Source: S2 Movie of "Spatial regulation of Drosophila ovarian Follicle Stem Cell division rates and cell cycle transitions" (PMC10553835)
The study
The authors use fluorescent cell-cycle reporters in fixed and living germaria (the front part of each ovariole) of adult female Drosophila to study how follicle stem cells cycle in different positions, and how signalling pathways affect this.

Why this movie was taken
It is a live example with raised JAK-STAT signalling, to compare with controls. C587-GAL4 drives UAS-Hop (fly JAK) and the FUCCI reporters in escort cells and follicle stem cells; flies were kept at 29C for 3 days to switch expression on. Nuclei with GFP only (green) are in G1; GFP plus RFP (yellow) means G2 or M, with M told by shape; S-phase nuclei have no colour or RFP only. Expression falls off posteriorly, near the stem cell/follicle cell border. The germarium was dissected, set in Matrigel and imaged by confocal microscopy; selected z-sections are shown. Single panel, anterior presumably left as in the paper's figures. White arrows mark the followed cell, scored as a layer 3 (most anterior) follicle stem cell. One image per 15 min, clock in h:min, 00:00 to 01:15. No scale bar seen in the frames checked.

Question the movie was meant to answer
Does the marked cell change cell-cycle phase during imaging, and if so how and when?

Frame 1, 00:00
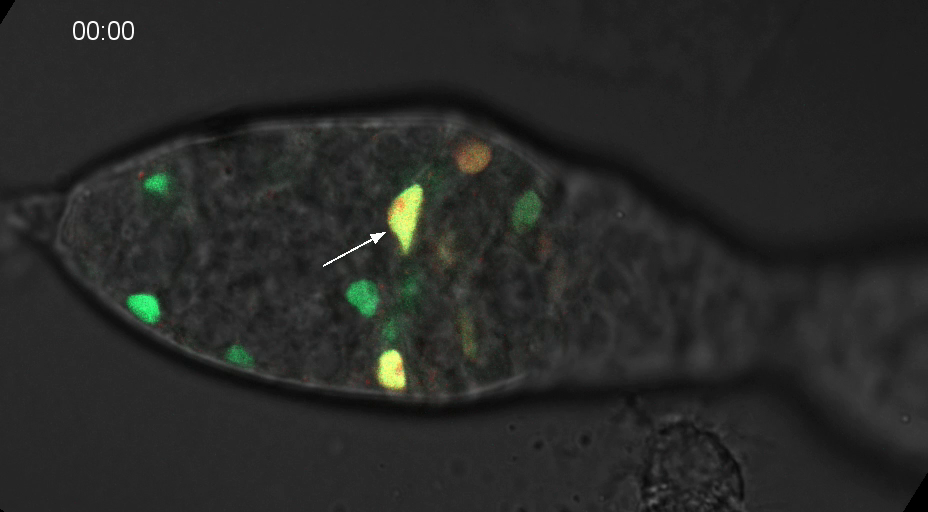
The germarium houses germline cysts, unlabelled here, wrapped by somatic escort cells anteriorly; further back, follicle stem cells (FSCs) ring the inside of the wall. Anterior FSCs can yield escort cells, while posterior ones yield the follicle cells that enclose cysts. In other work, JAK-STAT ligand comes from polar cells behind the FSCs, so layer 3 FSCs normally receive less signal and divide more slowly; C587-GAL4 with Hop evens the signal out, and S-phase labelling of layer 3 then matches the posterior layers (PMC7695452). The movie asks whether one such layer 3 cell moves through its cycle. In Fly-FUCCI, the GFP-E2F1 fragment is destroyed in S phase, and the RFP-Cyclin B fragment from mitosis through G1.

The marked FSC is in G2: its nucleus holds both reporters strongly and keeps a smooth, tapered interphase outline, without the rounding or spread of reporter expected in mitosis. A GFP-poor patch inside it is probably the nucleolus. A nucleus near the opposite wall, at a similar anteroposterior level, also carries both, so is in G2 or M. Just posterior to the marked cell, a nucleus at the near wall is richer in RFP than GFP, so is probably in late S or early G2. Anterior escort cells and a somatic cell just anterior to the marked one show GFP alone, so are in G1 or a resting G0, which this reporter cannot separate. Other nuclei further posterior are dimmer, as expected where C587-GAL4 fades, making their phases less certain.

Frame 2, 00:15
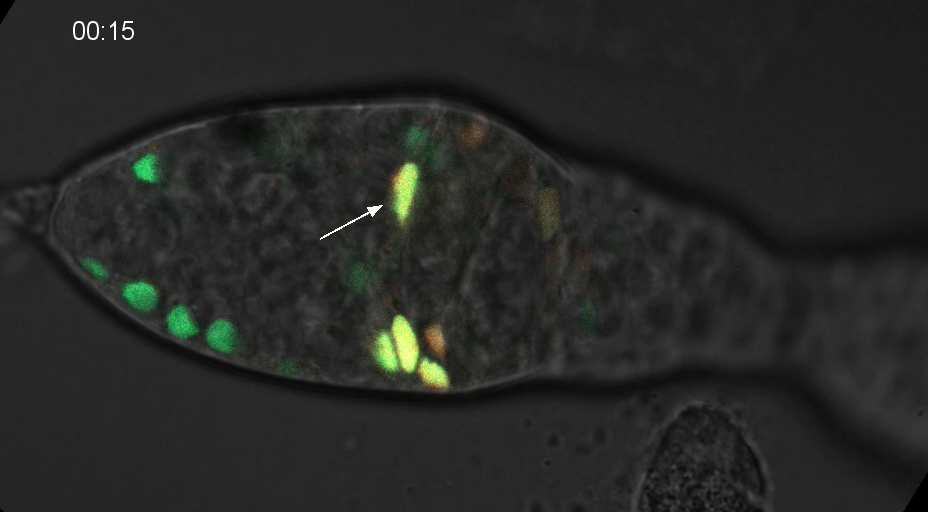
The marked FSC is still in G2. Its nucleus keeps both GFP-E2F1 and RFP-Cyclin B at high levels inside a smooth, elongated outline, so the cell has neither rounded up for mitosis nor destroyed its Cyclin B reporter. The nucleus looks slimmer, and its GFP-poor patch is now only a thin anterior edge. Both probably reflect a different optical level through the same nucleus, though a small change in nuclear shape is possible.

Near the opposite wall, four compact nuclei carrying both reporters now sit side by side where one was seen before. They are unlikely to be newborn daughters, because cells leaving mitosis lose RFP-Cyclin B and would show GFP alone. More escort cell nuclei, all GFP only, also appear along the anterior wall while other nuclei fade, so a shift in focal plane explains the new neighbours better than division. Three of the four have balanced reporters and smooth, elongated outlines that favour G2 over M, the most anterior carrying relatively less RFP. The fourth, lying posteriorly, is richer in RFP, as the near-wall nucleus behind the marked cell still is, so both are probably in late S or early G2, with GFP-E2F1 still low after S phase.

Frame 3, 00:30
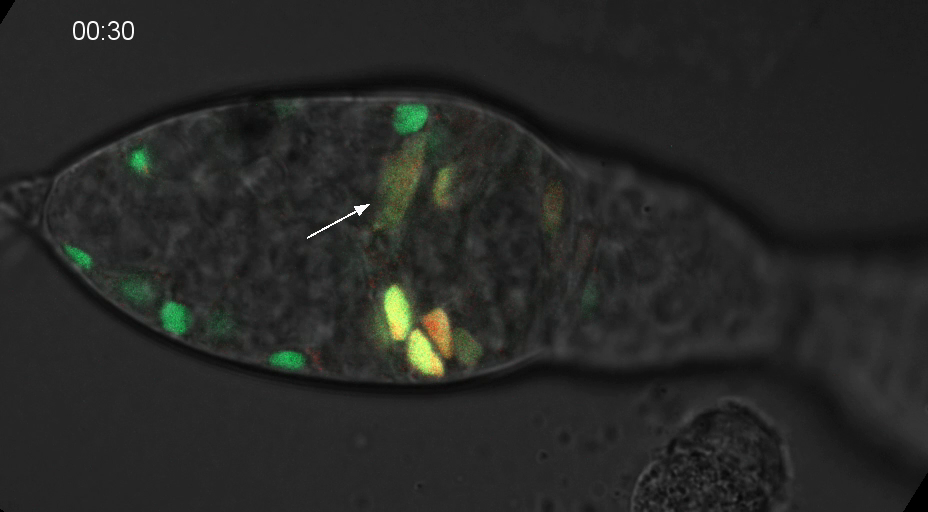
The marked FSC has probably entered mitosis. Its compact nucleus has given way to a paler, larger area, tapered at both ends, in which GFP-E2F1 and RFP-Cyclin B are mixed. This fits the nuclear envelope becoming leaky, so that nuclear reporters spread and dilute through the cytoplasm. Defocus could dim the nucleus too, and the focal plane has shifted somewhat, but the pale area has a fairly distinct posterior edge and fills what looks like a cell outline.

Because RFP persists, the anaphase-promoting complex has probably not yet cleared the Cyclin B reporter, placing the cell before mitotic exit, perhaps in prometaphase or metaphase. Chromosomes are unlabelled, and the cell has not obviously rounded.

The G1 nucleus at the adjacent wall is unlikely to be a daughter, since faint GFP was already there at 00:15. Opposite, two neighbours remain compact and in G2, while one richer in RFP may be in late S or early G2, rebuilding GFP-E2F1.

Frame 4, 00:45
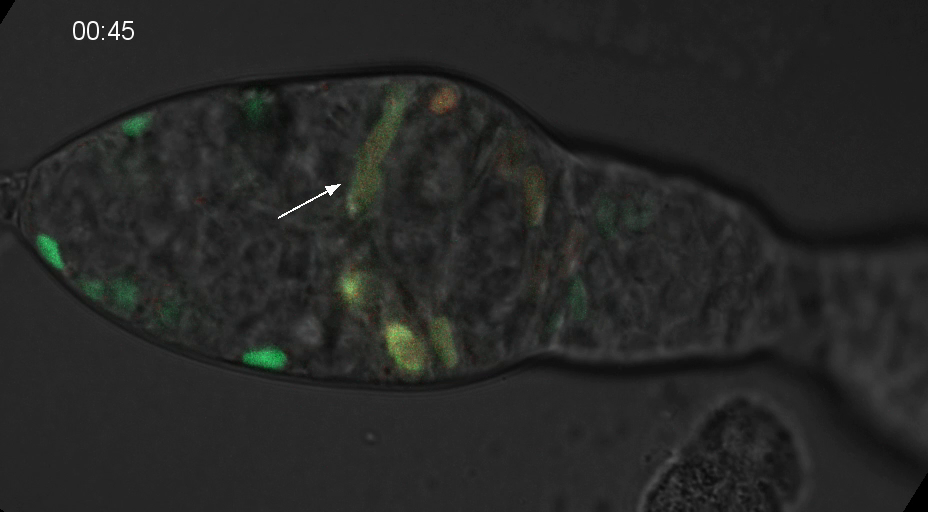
The marked FSC probably remains in mitosis and has not divided visibly. Its GFP-E2F1 and RFP-Cyclin B still fill a pale, continuous area with no compact nucleus, and this area now forms a longer, narrower strip reaching the germarial wall, about twice as long as the nucleus was in G2. A second time point with the same spread supports the reading that nuclear contents have leaked into the cytoplasm: the strip follows a plausible cell outline with fairly sharp sides, which a defocused nucleus would not explain well.

RFP relative to GFP stays within the range of the G2 nuclei, so there is no sign yet that the anaphase-promoting complex has destroyed the Cyclin B reporter, and the cell is probably still before mitotic exit. The lengthening might be early anaphase elongation, or just a different section through a cell stretched across the germarium. There is no clear furrow or pair of daughter nuclei.

The adjacent G1 nucleus has left view, and an RFP-rich nucleus is again in view at the wall just posterior to the marked cell, where one lay at 00:00 and 00:15, while the opposite G2 neighbours look dimmer or blurred. These changes probably reflect another focal shift rather than phase changes.

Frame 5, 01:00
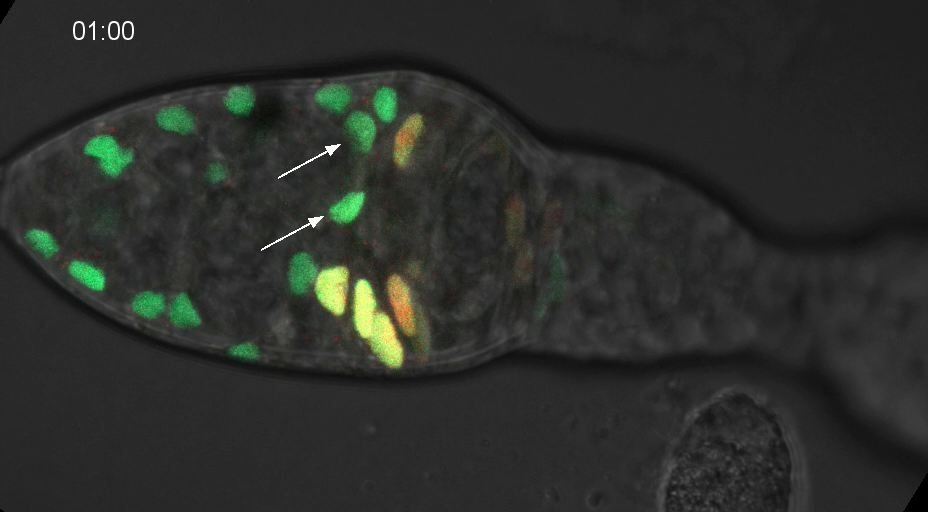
The marked FSC has completed nuclear division, and both daughters are now in G1 or just entering it. Two compact nuclei dominated by GFP-E2F1 lie along the line of the earlier strip, which supports reading that spread signal as mitosis. The anaphase-promoting complex has probably cleared nearly all RFP-Cyclin B within this 15 min, while GFP-E2F1 survived because its destruction is tied to S phase. The clearance looks very recent: the deeper daughter keeps a trace of RFP, its RFP relative to GFP being about a fifth of the G2 value, which the anterior escort cells lack, and its sister may keep a little too. Re-formed nuclear envelopes would then let GFP concentrate again in each nucleus. The whole passage from G2 to G1 took at most 45 min, from 00:15.

The daughters are separated across the germarium and sit at similar anteroposterior levels, so division itself has not clearly sent one posteriorly. A faint strand between them may be shared or stretched cytoplasm, leaving abscission uncertain. Their unequal brightness could simply reflect depth.

Opposite, three neighbours retain both reporters in compact nuclei and remain in G2, and the RFP-rich one behind them still has not balanced its reporters. The extra G1 nuclei nearby, like those along the anterior walls, more likely came into focus than arose by division.

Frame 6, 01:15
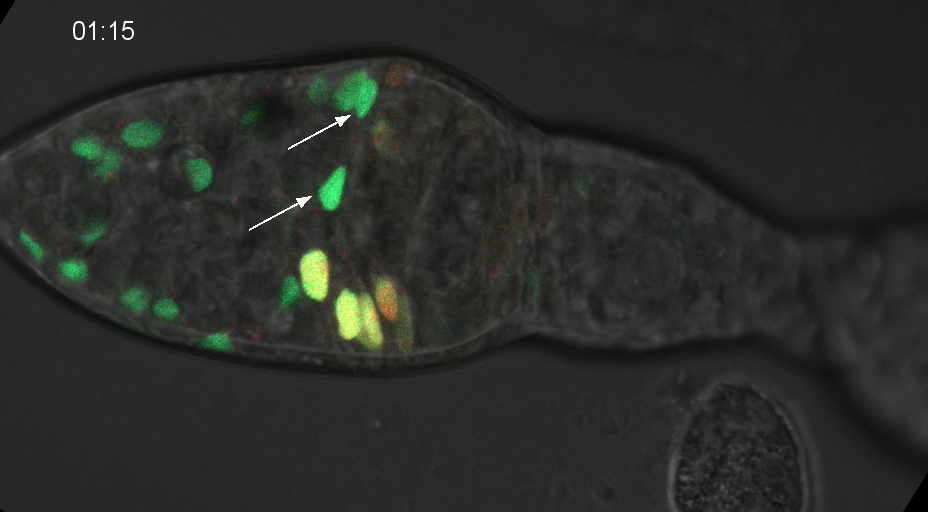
The deeper daughter remains in G1, and its sister probably does too, so the exit from mitosis was complete and not a passing loss of signal. GFP-E2F1 stays nuclear, RFP-Cyclin B has not returned, and the trace left in the deeper daughter at 01:00 has roughly halved, as expected if destruction of the Cyclin B reporter continues into G1. Persistent GFP also shows that the followed daughter has not entered S phase, which would destroy it.

The daughter deeper in the tissue now has a more drawn-out, tapered nucleus, probably as it fits back between germline cysts, though a different section is possible. Nearer the wall two G1 nuclei overlap, and which of them is the sister is uncertain: allowing for tissue drift, the brighter, posterior one lies close to where a G1 neighbour was at 01:00, so the dimmer one may be the sister. Either would put the pair about a quarter further apart than before, but the change of section makes movement uncertain. The faint strand is no longer clear, but that does not establish abscission.

Opposite, the neighbours still hold both reporters in compact nuclei and have not divided. Thus the marked FSC went from G2 through M to G1, while raised Hop did not push nearby cells into mitosis together. One division cannot show that JAK-STAT caused it.

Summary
The germarium's escort cells and follicle stem cells (FSCs) wrap and support germline cysts, and FSC division renews the stem cells and supplies new somatic cells. Fly-FUCCI reads the cycle through protein destruction: GFP-E2F1 is lost in S phase, RFP-Cyclin B from mitosis through G1. Here C587-GAL4 also drives Hop, which in other work raises JAK-STAT activity to an even level across the FSC layers and raises layer 3 S-phase labelling to about 41% (PMC7695452).

At 00:00 and 00:15 the marked layer 3 FSC was in G2, with both reporters in a compact nucleus. By 00:30 both had become diluted to about a third through a paler, cell-shaped area, and at 00:45 they filled a long strip reaching toward the wall in G2-like proportions, so the cell was probably in mitosis with a leaky nuclear envelope. At 01:00 two compact nuclei held GFP with only a trace of RFP, showing that RFP-Cyclin B had been nearly cleared and GFP had gathered again in G1 nuclei. At 01:15 the deeper daughter was still in G1 with even less RFP, and its sister probably was too. Several FSC-region neighbours on the opposite side stayed in G2, one remained RFP-rich (late S or early G2), and the visible anterior escort cells stayed in G1 or G0. Many other changes probably reflect focal shifts.

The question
Yes: the marked cell passed from G2 through M into G1, producing two daughters. The movie answers this clearly for the start and end states: G2 at 00:00 and 00:15, and paired G1 nuclei at 01:00. The timing is answered only partly. Mitotic entry probably fell between 00:15 and 00:30, and exit between 00:45 and 01:00, so the dispersed stage lasted between 15 and 45 min. In the wild-type movie of the same study, a layer 1 FSC passes through a similar dim, spread stage in under 20 min, so raised Hop gives no sign of a faster mitosis; any effect more likely lies in how often cells enter the cycle or leave G2. Chromosomes are unlabelled and neither anaphase nor cytokinesis was seen. The daughter nearer the wall is not securely identified at 01:15. The wild-type cell is in a different layer, and one cell cannot show that raised JAK-STAT caused or hastened the division.

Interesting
1. The FSC seems to divide while elongated, separating its daughters across the germarium rather than along its anteroposterior axis. The wild-type layer 1 FSC also separates its daughters mainly across the axis, so this probably does not depend on Hop. Germline cysts may constrain cell shape and orient the spindle, initially keeping daughters in the same layer. Moderately sure of the orientation, less of the lack of rounding. Test: image membrane, histone and spindle markers in 3D across many divisions.

2. Opposite neighbours keep both reporters in compact nuclei, at nearly constant proportions, while the marked cell divides. Normal adult FSCs are mostly in G2 or S, with few in G1 (PMC8536258), so G2 may be long or held locally, for example by limiting String (Cdc25). Fairly sure of the asynchrony, unsure of any hold, since 75 min is short and focus varied. Test: longer imaging, with String raised or reduced.

3. Visible anterior escort cells show GFP only, as normal anterior ones do (PMC8536258), although C587-GAL4 should express Hop there too. In other work the same Hop expression made about 10% of these normally quiescent cells enter S phase (PMC7695452), so raised JAK-STAT can make some cycle; the few seen here may simply not include one, and S-phase cells lacking colour would be missed. Why most stay quiescent is open; anterior Wnt or low cycle-gene expression might restrain them. Fairly sure of the phase, unsure of the reason. Test: EdU labelling with a STAT reporter in the same escort cells, with Wnt signalling lowered, and controls.

